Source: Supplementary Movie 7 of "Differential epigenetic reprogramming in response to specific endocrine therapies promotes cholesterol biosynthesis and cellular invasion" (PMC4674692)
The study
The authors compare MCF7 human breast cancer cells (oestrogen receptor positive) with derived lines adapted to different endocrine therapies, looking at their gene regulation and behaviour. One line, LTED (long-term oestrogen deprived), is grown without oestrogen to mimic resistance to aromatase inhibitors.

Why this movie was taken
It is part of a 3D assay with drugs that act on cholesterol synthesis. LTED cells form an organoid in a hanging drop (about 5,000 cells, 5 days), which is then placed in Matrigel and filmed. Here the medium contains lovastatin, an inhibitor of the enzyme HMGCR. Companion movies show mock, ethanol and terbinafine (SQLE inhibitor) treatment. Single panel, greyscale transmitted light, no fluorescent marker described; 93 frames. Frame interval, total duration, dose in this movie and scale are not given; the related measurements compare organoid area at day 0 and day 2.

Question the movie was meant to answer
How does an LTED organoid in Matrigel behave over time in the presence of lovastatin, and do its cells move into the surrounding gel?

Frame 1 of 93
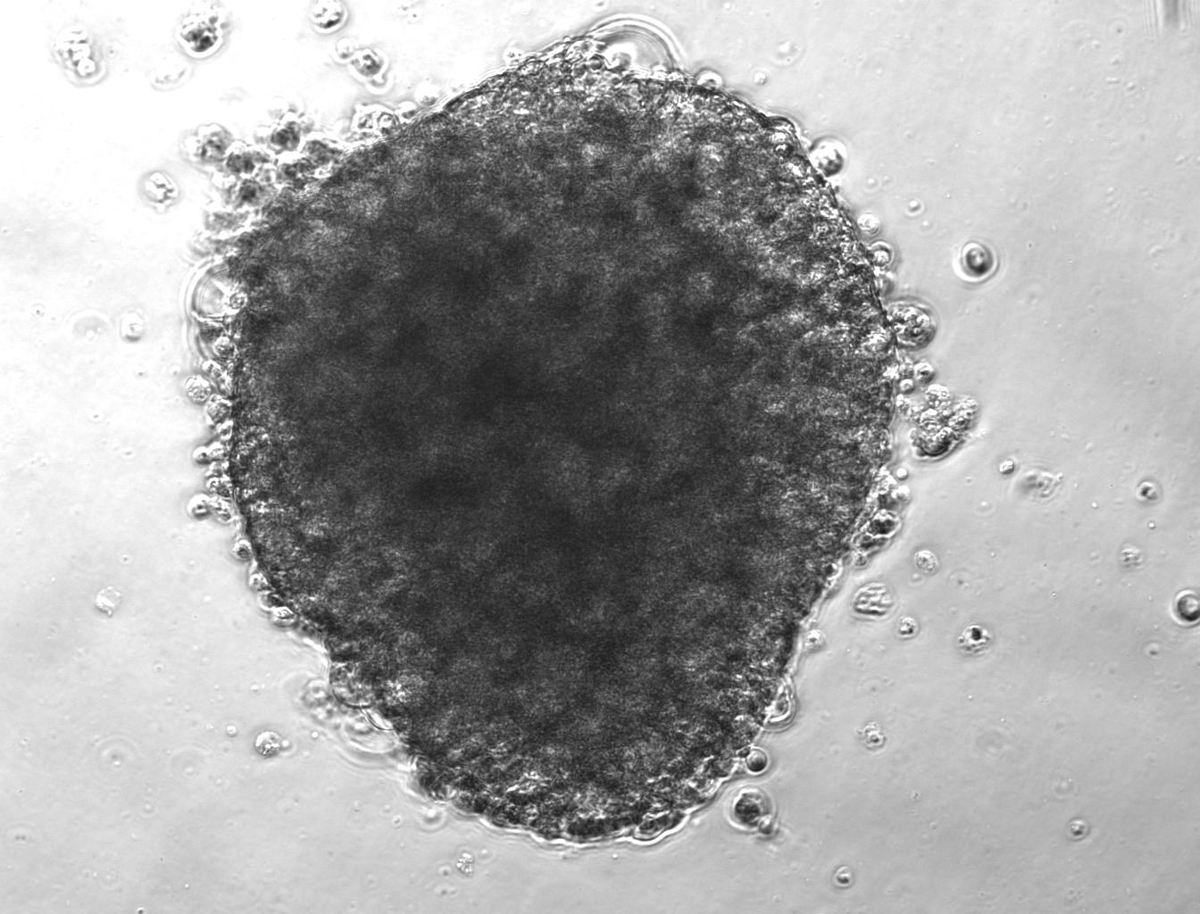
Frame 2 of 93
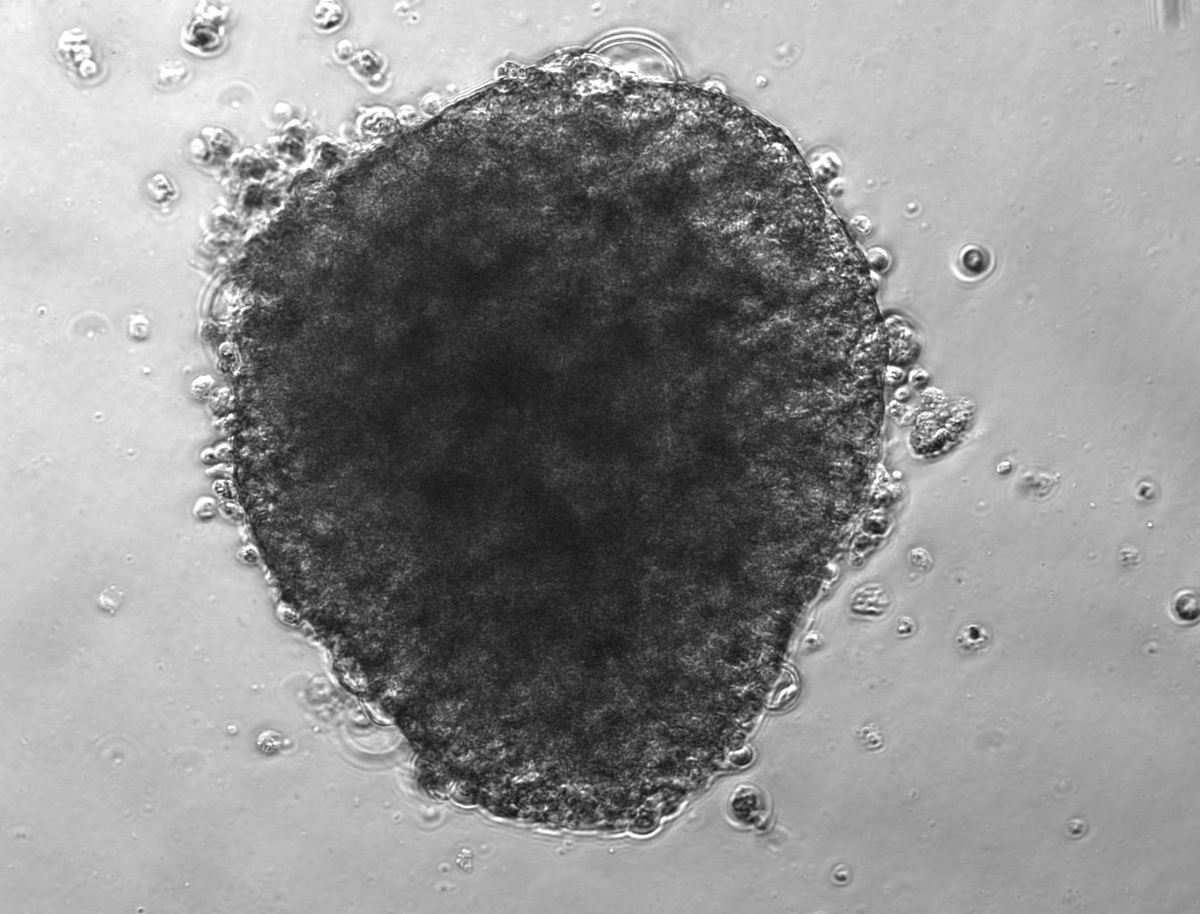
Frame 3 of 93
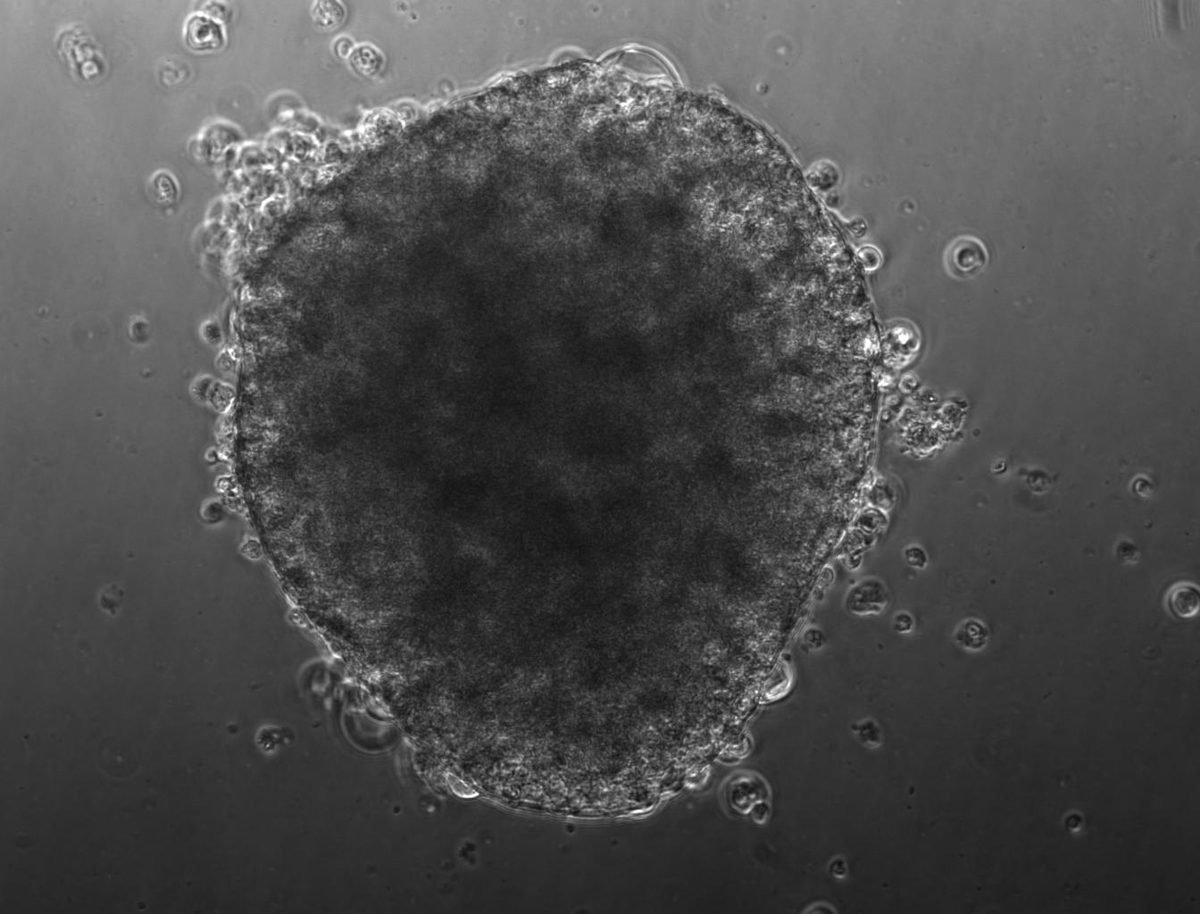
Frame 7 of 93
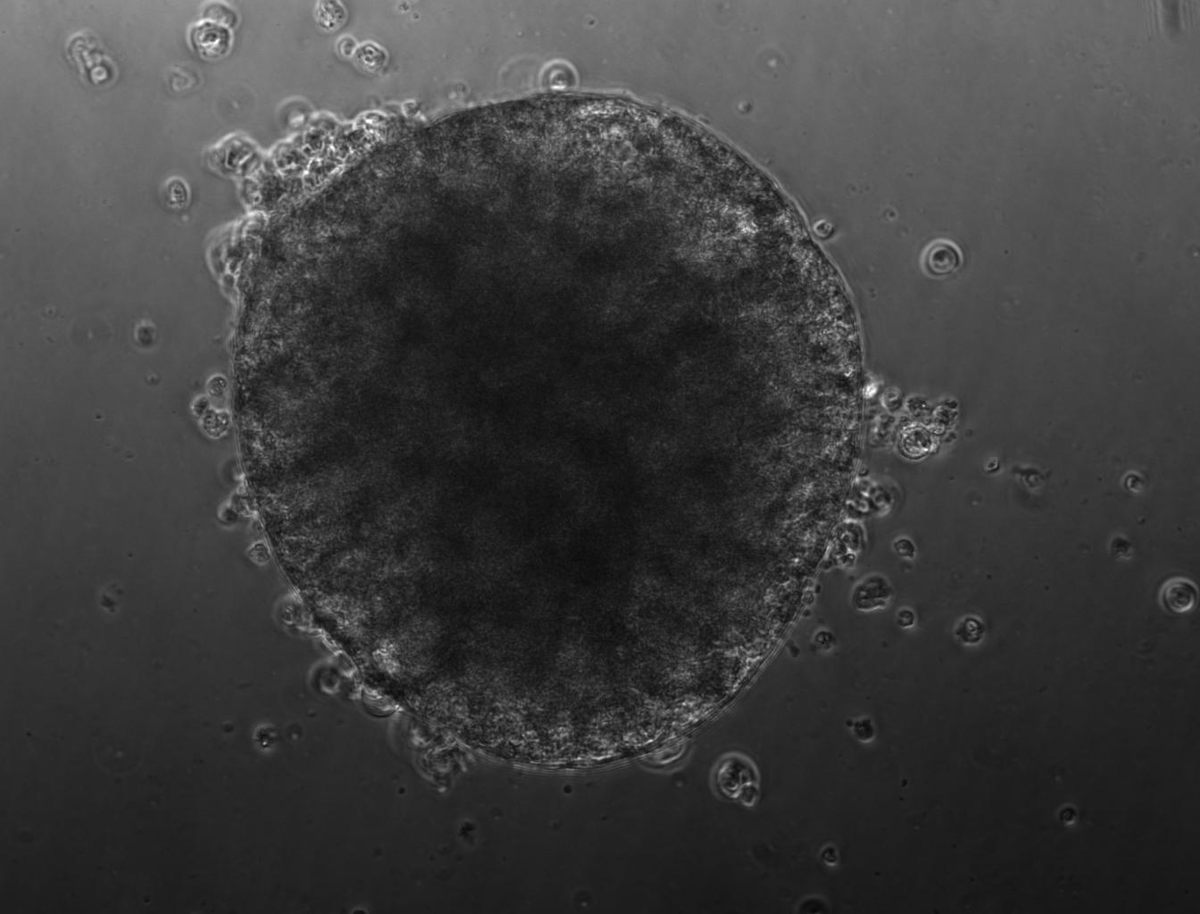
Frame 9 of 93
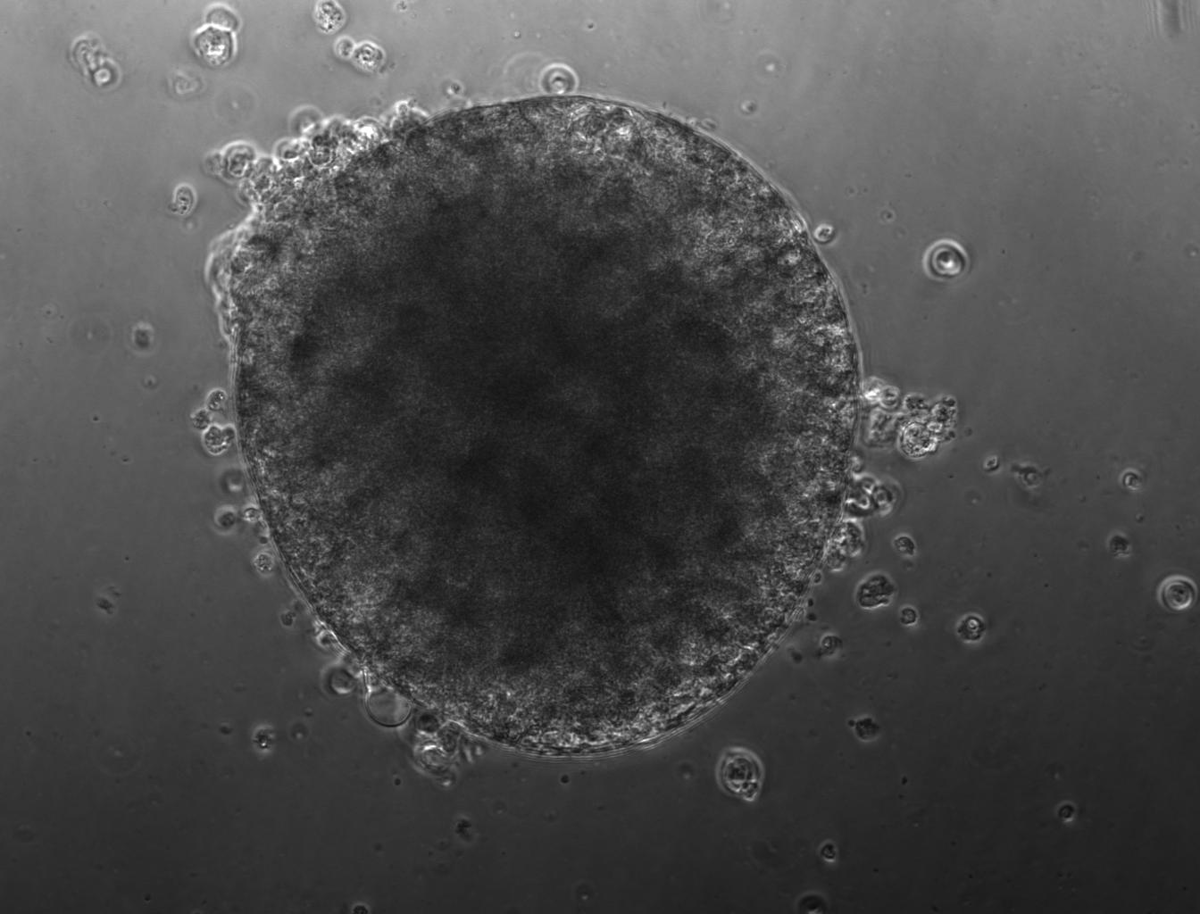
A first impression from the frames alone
Gel markers reverse before the obvious lobes, then stall. Seen: the isolated cell beyond the upper-right flank moves inward during compaction. It starts back outward at about frames 19-27, when that rim is still smooth, passes its starting position by about frame 35, and nearly stops from about frame 43. The loose clump also moves in and then out. A loose cell beyond the lower left hardly moves over frames 9-40, which argues against whole-field drift. Inference: stored gel strain may first relax, then the organoid pushes, and later surface rearrangement or entry between lobes proceeds with little further displacement of the gel. The contractile-to-expansive switch would then precede the visible rim breakdown.

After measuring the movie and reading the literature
Gel markers move out before the rim breaks
In one movie, loose cells in the gel to the right of a breast-cancer organoid move outward as it regrows, and along two of nine lines checked they do so before the facing edge breaks up, but other sides behave differently and the later "stall" begins at a refocus and is not shared by most markers.

Several tests this claim needs are missing. There is one focal plane, no force measurement, no inhibitor and no second lovastatin movie. Two tests came out against it: the gel does not generally stall after frame 43, and the reversal is not organoid-wide.

What is seen: an LTED organoid in Matrigel with lovastatin rounds up, shrinks, regrows, and then its smooth edge breaks into lumps. Thirty stray cells or clumps in the gel served as markers. Over frames 19-27 all 11 right-side markers move outward by at least 6 px, but only 3 of 13 outside the right and lower right move outward by 5 px or more. Uniform drift cannot explain this: from frame 11 to 41 the distance to opposite-flank cells grows by 31-50 px in 8 of 8 right-side cells tested.

Does the gel turn before the rim breaks? On 2 of 9 rays, both upper right, yes; for the isolated cell the lead is about 4-8 frames. On two upper-left rays the rim advances while the markers sit still. Five rays do not test it. Rim timing was read by eye, the cap is blurred when first seen, and focus seems to change near frame 28. Breakdown outside the plane could have come first.

The reported stall begins at a refocus between frames 42 and 43. The isolated cell then does move little. But over 52-65, 9 of 17 usable markers move inward by at least 8 px, including all three usable lower-right ones (22-34 px).

The likeliest account, about 60% and for this organoid only, is compaction followed by bodily enlargement with translation or rotation. Area is lowest at frames 14-20 and the mean radial term at about 13. Evidence against close coupling: drift-corrected separations are lowest at frames 5-7 in all eight cells, and one lower-left marker moves out beside a receding rim. Cause and mechanism are untested.

Area shrinks then regrows in 4 of 4 companion movies, so that part is not specific to lovastatin. Marker motion repeats clearly in 0 of 3: ethanol pairs split three longer, three shorter; terbinafine is mostly shorter; mock lacks markers on one side.

The paper shows area ratios only (Figs 1 and 6; text; supplement word search). The nearest opened paper tracks landmarks around compacting, then invading spheroids, with inward gel motion. What remains new is a one-flank outward reversal in one movie.

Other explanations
1. Uniform stage or gel drift alone: rejected for frames 11-41, because separations change in 8 of 8 right-side cells. A shared rightward component of about 23-33 px by 33-43 is fitted, so the raw path overstates gel strain.

2. Out-of-plane lobes push the gel before entering focus (about 20%): the cap is blurred when first seen and focus changes at about 28. Not excluded; needs z-stacks.

3. Focus or oblique-illumination shift: explains the 42-43 step. A uniform shift cannot change separations, so it does not explain 19-41. A depth-dependent shift is not measured.

4. Stored strain relaxes, then active pushing, then entry with little gel displacement (about 10%): inward-then-outward order fits the right side. No force, relaxed reference or blebbistatin data. The last stage came out against: 9 of 17 markers move inward over 52-65.

5. Gel flow, swelling or organoid translation as the main cause (about 10%; minor contribution likely): LL3; in ethanol, right-side gel is stretched (R5-R4 +42 px by 43).

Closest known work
Nearest opened: PMC13768457: MDA-MB-231 spheroids in BME, matrix landmarks tracked; peripheral compaction precedes protrusions; matrix moves inward, with regional and timing differences. Same: landmark tracking, compaction first, regional differences. Left as new: outward reversal on one flank, in an LTED organoid; n = 1 movie.

PMC11069407 (opened): glioblastoma spheroids in collagen; gel deforms before migration; far gel moves inward whether the spheroid contracts or expands. It notes earlier reports of gel expansion or relaxation of contractile stress. Differs: collagen, inward gel during expansion.

PMC2645686 (opened): growing mammary tumour spheroids compress bead-labelled agarose. Same: enlargement compresses gel. Differs: no invasion, 30 days.

PMC7192581 (search abstract only): collective spheroid contractility from collagen deformation.

Gordon et al. 2003 (Exp Cell Res 289:58), cited in PMC11069407, on stress from an expanding tumour system: not opened, a lead only.

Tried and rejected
Uniform drift as sole cause (rejected). General stall after 43 (rejected: refocus at 42-43; 9 of 17 markers inward over 52-65). Uniform radial field (poor fit, residual about 10 px). Exact coincidence of marker reversal and area minimum (not supported by separations, which bottom at 5-7 in 8 of 8). Repeat in ethanol and terbinafine (mixed signs; ethanol radial term 5.2±1.5 at 27 but 1.6±2.2 at 45; terbinafine fit erratic with poor tracks early and late). Mock: seven seeds, all right side, two lost by frame 18. Checks returned no output and were rerun as 9 and 22. Frames 1-2 and 93 were not used for tracking; 93 looks like the opening image repeated. My first report wrongly listed R9 as moving inward after 52; its motion is tangential.

